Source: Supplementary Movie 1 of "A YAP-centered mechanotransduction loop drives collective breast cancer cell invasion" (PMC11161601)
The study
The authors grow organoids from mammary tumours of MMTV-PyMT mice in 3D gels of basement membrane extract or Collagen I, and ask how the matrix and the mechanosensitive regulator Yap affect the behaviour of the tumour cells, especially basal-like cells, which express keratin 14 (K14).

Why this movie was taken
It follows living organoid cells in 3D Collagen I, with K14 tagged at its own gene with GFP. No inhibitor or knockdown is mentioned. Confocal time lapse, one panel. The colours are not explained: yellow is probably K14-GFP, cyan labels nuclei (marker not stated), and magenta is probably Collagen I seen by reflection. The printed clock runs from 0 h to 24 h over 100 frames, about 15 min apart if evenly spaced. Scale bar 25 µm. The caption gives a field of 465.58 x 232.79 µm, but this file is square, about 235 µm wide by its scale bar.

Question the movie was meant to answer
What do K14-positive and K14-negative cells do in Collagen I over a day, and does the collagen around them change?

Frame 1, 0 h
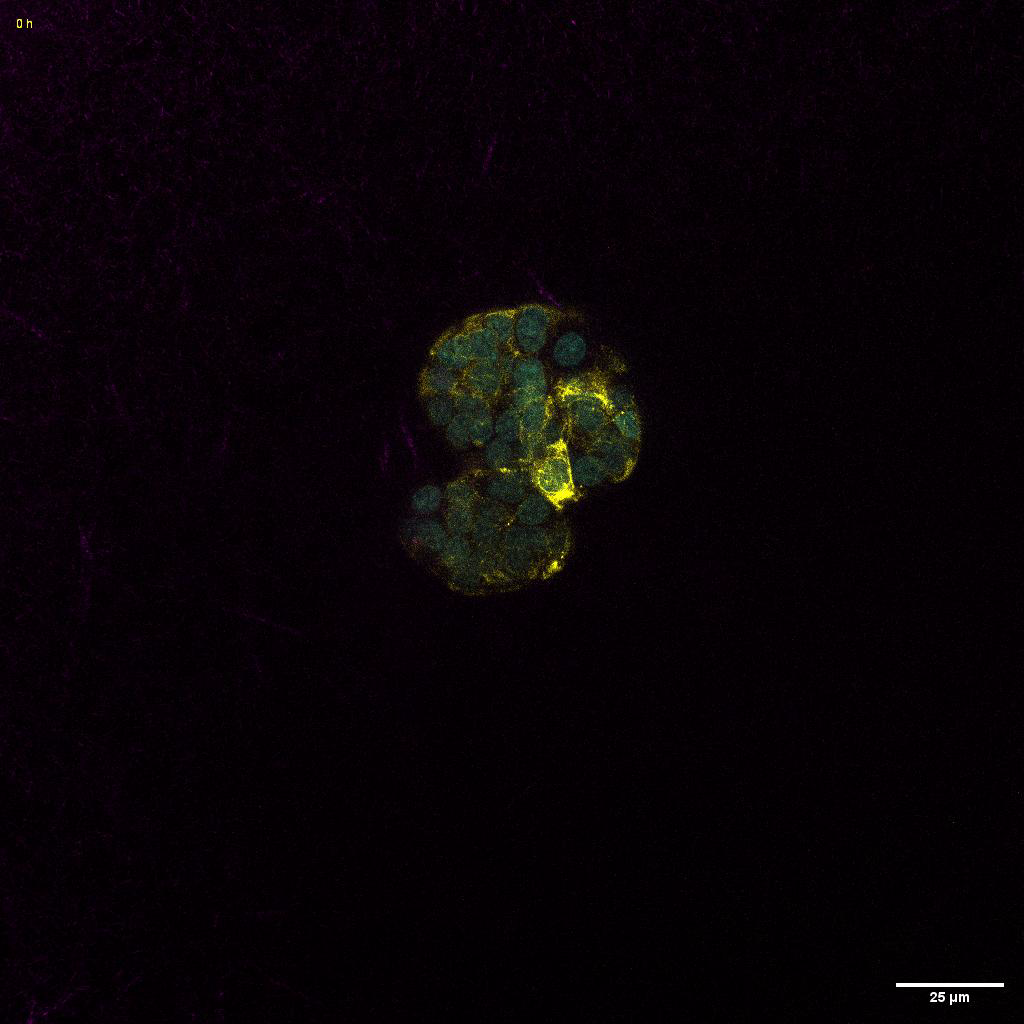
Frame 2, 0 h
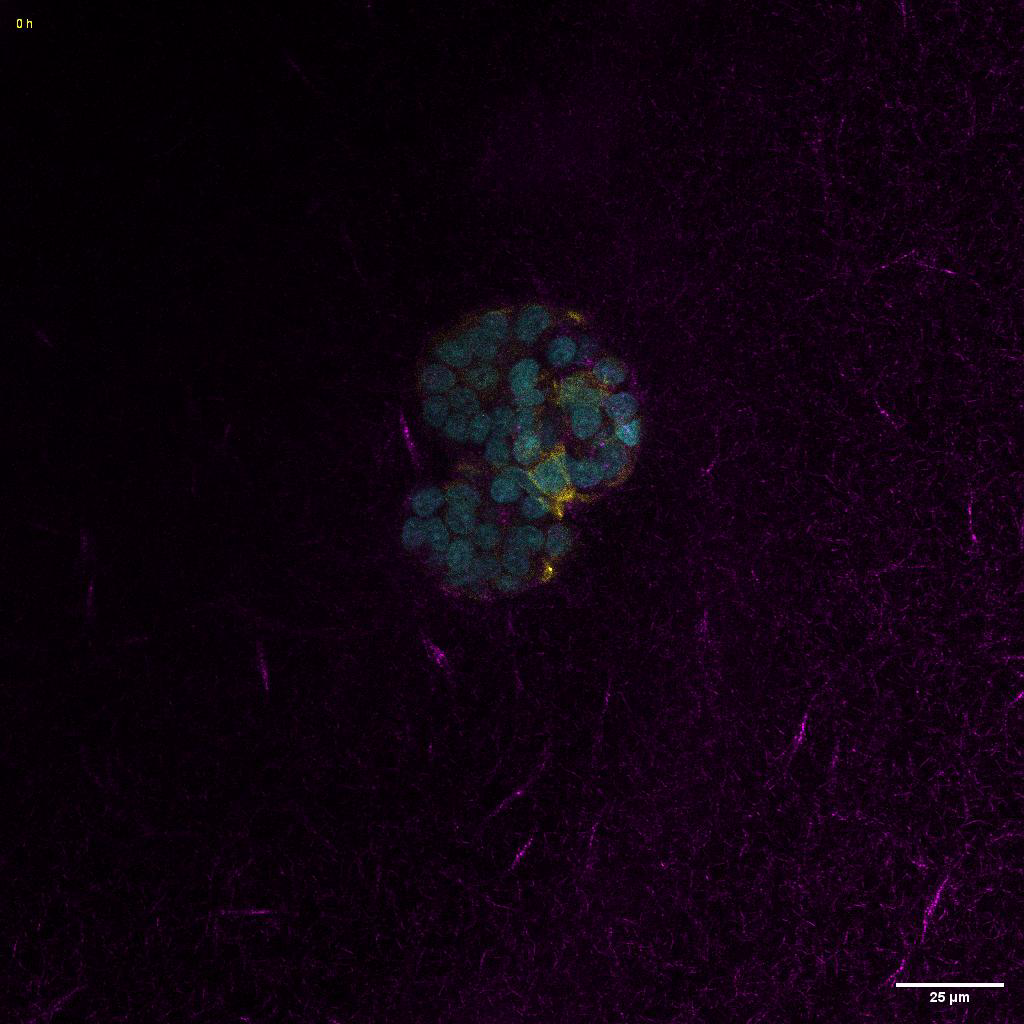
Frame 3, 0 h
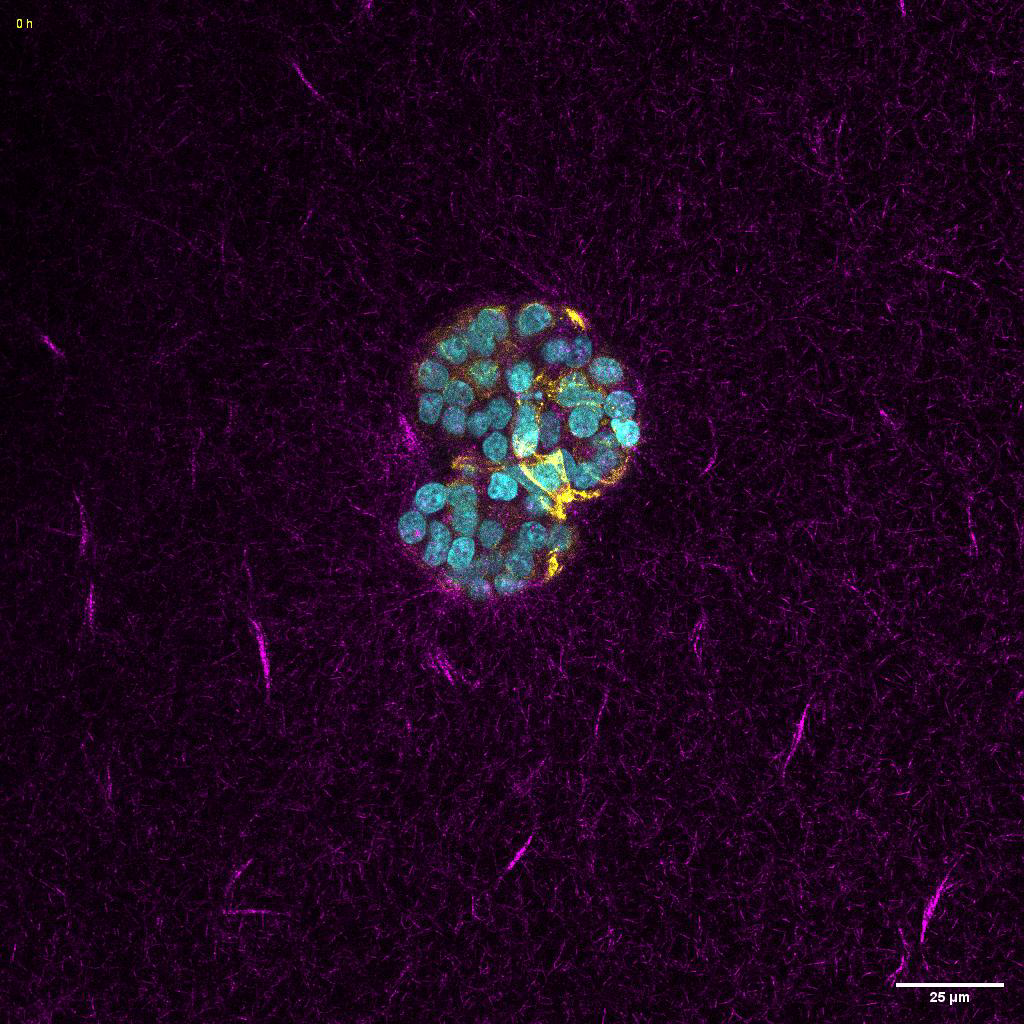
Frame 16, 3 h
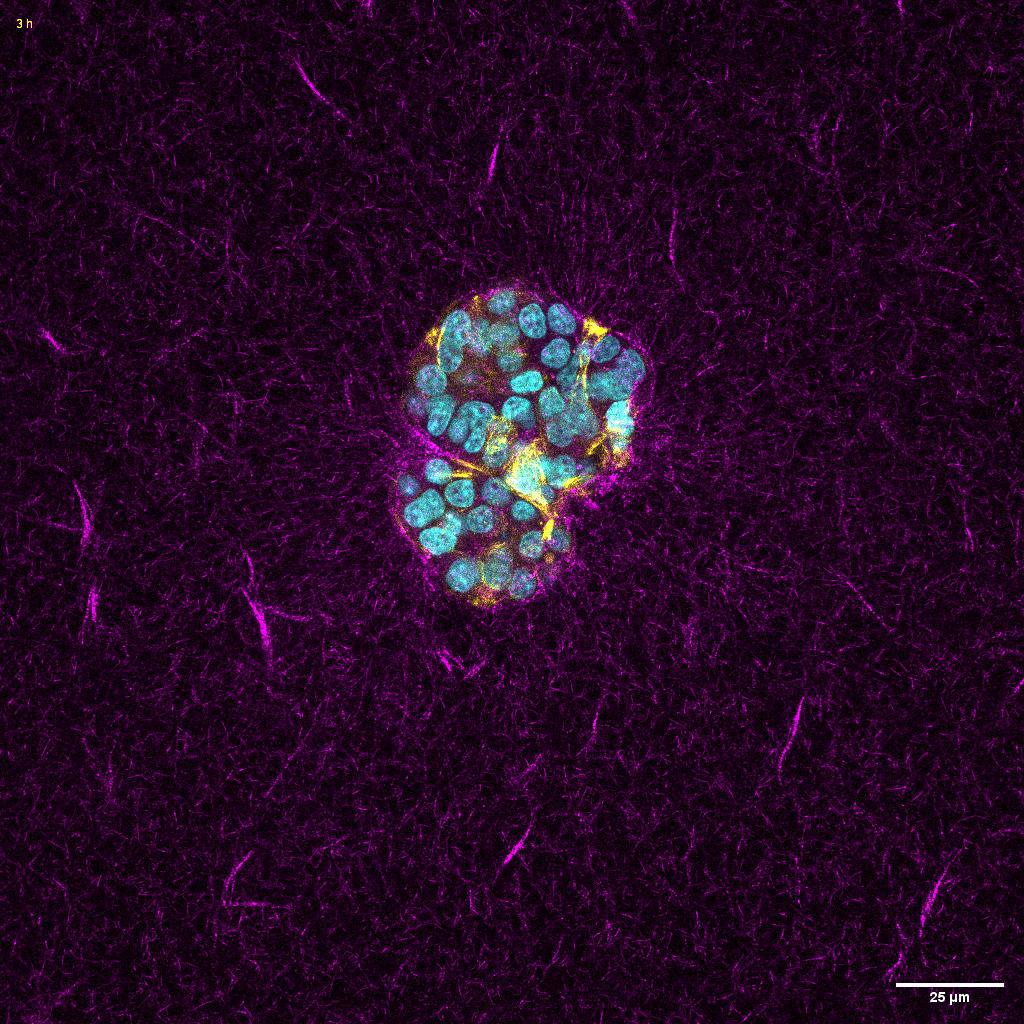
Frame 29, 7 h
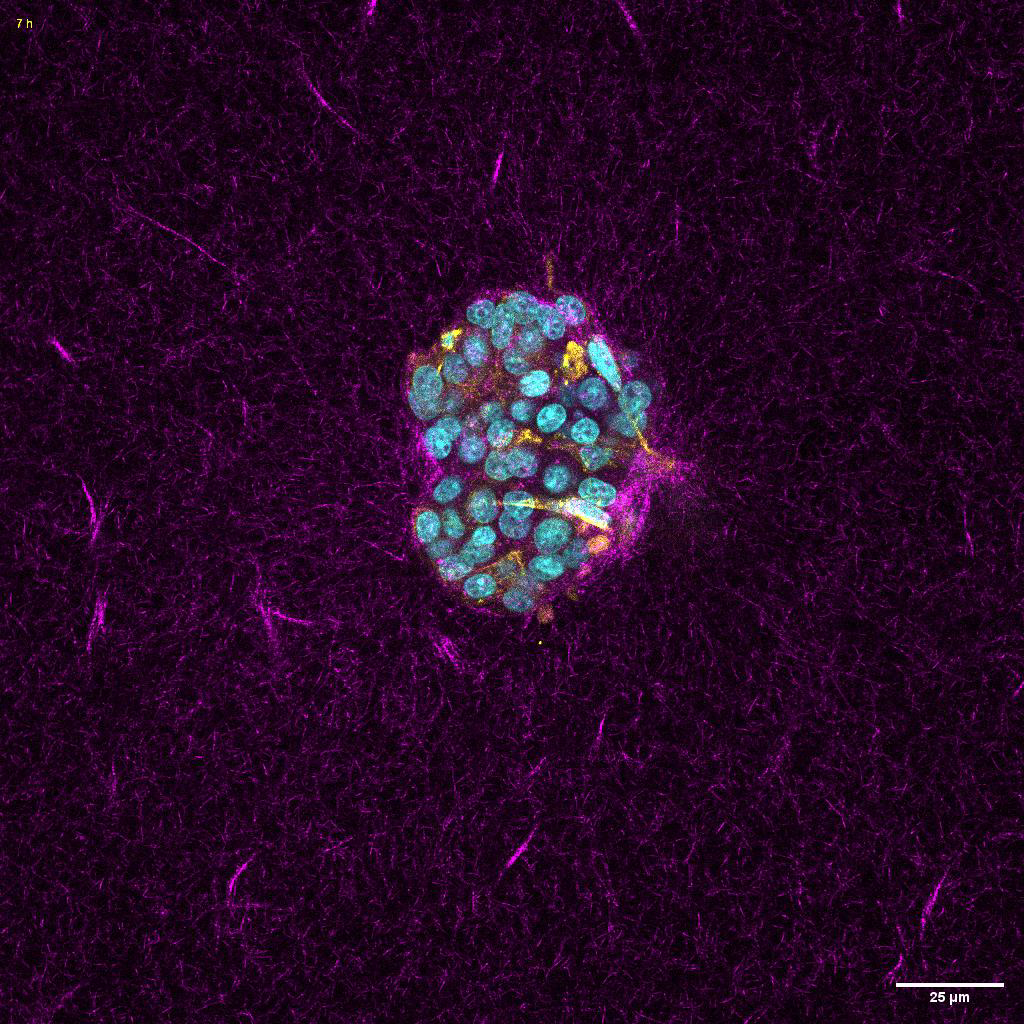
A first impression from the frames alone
A single K14-high cell spans both clefts while the lobes fuse, then withdraws from one side and exits at the other. Seen: the cleft cell sends K14-rich processes inward. By frames 16-26 its K14 reaches from the outer notch nearly to the opposite cleft, along the seam between the lobes. The inner cleft closes over this period. The cell then becomes a spindle with its nucleus on the notch side, its tail shortens, and the notch becomes the main invasion site. The two clefts start out alike but end differently. Inference: the cell may act as a contractile or keratin-reinforced tie that zips the lobes together, and the side toward which its nucleus polarises may choose the invasion site. Alternatively, it may simply be squeezed into the seam as the lobes merge by their own surface tension.

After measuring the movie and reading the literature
Keratin-14 cell lies along seam between merging lobes
In one two-lobed breast tumour organoid, a basal-type cell in the crease, perhaps with neighbours, forms a keratin-14 band along the seam for a few hours, then becomes a spindle pointing at one edge and leaves view; whether it pulls the lobes together or sets where invasion starts was not tested.

What cannot be tested comes first. This is one organoid in one optical plane, with no membrane, actin or myosin label, no ablation, and no other movie with K14. So neither 'one cell', nor 'a tie', nor 'chooses the invasion side' can be established here.

What is seen: a K14-rich cell sits in the outer notch from the first usable frames, and K14 already reaches the opposite cleft at frames 3-7. The band is therefore not built at frames 16-26. Along the seam it is continuous within 1 µm in 18 of 24 frames and broken in 6, mainly frames 23-25, when bright K14 lies over a different nucleus at the inner edge. The profile can merge separate strands, so one cell or several is an even bet.

The retreat from the inner side is one 17 µm step between frames 26 and 27. Nuclei in the seam match worst then, but nearly as badly at frames 32 and 40, so a plane change is only possible. Afterwards the tail lengthens, then breaks, leaving a piece inside. The spindle's nucleus moves outward and vanishes after frame 37; no exit is followed.

The tie reading is not supported. The strand runs along the seam, where tension would draw the clefts inward rather than press the lobes together, and its left end moved outward. My cleft depths are coarse, but both methods leave an indentation after that end is gone. The paper's K14 knockout invades normally, which does not test fusion.

Site choice is less clear than a simple no. Collagen at the notch rose at frames 14-18, before the nucleus moved, and another K14-positive cell from the upper lobe protruded there. But the cleft cell's own K14 process extended into the notch at frames 12-19, while the other cell's tip was still. So the nucleus did not choose the site; its process may have helped. The clefts already differed at the start.

The simplest account is a basal-like cell caught in a crease, drawn out as lobes merge, then joining K14-positive invasion of the kind the paper reports. Stretching and crawling cannot be separated. The luminal organoid that keeps its lobes for 40 h is a reason to ask whether basal-like cells aid merging, not evidence that this one did.

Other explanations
1. Contractile or keratin-reinforced tie zipping the lobes. About 7%. For: K14 band present while lobes merge, continuous within 1 µm in 18 of 24 frames; luminal organoid keeps lobes (confounded by age, size and genotype). Against: strand direction; an indentation remains after the left end is lost at f27. The K14 knockout, with K5 and K17 strongly reduced, left PyMT strand number and length similar; that tests invasion, not fusion. No recoil test exists.
2. This cell chooses the invasion side. About 12%. For: its K14 process extends into the notch at f12-19 as collagen rises. Against the nuclear-polarity version: the nucleus moves after the rise, and another cell protrudes there too.
3. Inner-cleft K14 belongs partly to another cell. About 50%, compatible with the best explanation. For: 6 of 24 frames with gaps, ring, patch on another nucleus. Against: 18 of 24 frames without a gap above 1 µm; smooth line by eye at f26.
4. Plane change explains the f26-27 jump. About 45%. For: seam-box correlation minimum. Against: similar lows at f32 and f40; left box normal at f27.
5. Active migration of an interior basal-like cell toward collagen. About 40% as a contributor; fits the spindle and outward nuclear movement.

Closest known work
PMC11161601 (opened) is the nearest: same movie; pre-existing K14-high cells become leaders and remodel collagen. Left as new: only the description, in 1 organoid, of K14 lying along the seam of two merging lobes before the spindle forms.
PMC10112963 (passages opened): cells near a forming mammary cleft slow down and orient migration and protrusions toward it. Differs: cleft formation in branching, not closure; no K14 band in the passages read.
PMC11069407 (passages opened): glioblastoma spheroid surface tension and collagen contraction before invasion. Differs: no fusion or K14.
PMC7387529 (abstract only): spheroid fusion and limits of the liquid-drop analogy.
PMC10760762 (abstract only): leader cells protrude along aligned collagen with larger traction.
PMC6042798 (abstract only): K14-positive 4T1 cells are invasive in 3D.
PMC3941206, tried as the likely id of Cheung et al. 2013, is not in the open collection and was not read.

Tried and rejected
Cleft depth by two outline methods: a check uses a fixed threshold and is affected by the frame 3 ramp; a check jumps with threshold. No fusion rate is claimed. Automatic nuclear tracking drifted to a neighbour after f28 (correlation 0.53 at f29); later positions are by eye. K14 longest-run length joins neighbouring cells at f17-22 and f33-34 and was not used as a cell length. My earlier wording that the band looks continuous only at f18-22 and f26 is withdrawn: the profile is also continuous at f7-9, 11 and 12. XY drift, bleaching and saturation were checked and do not explain the event. Two searches for bridging cells or cleft-set invasion sites found no match.

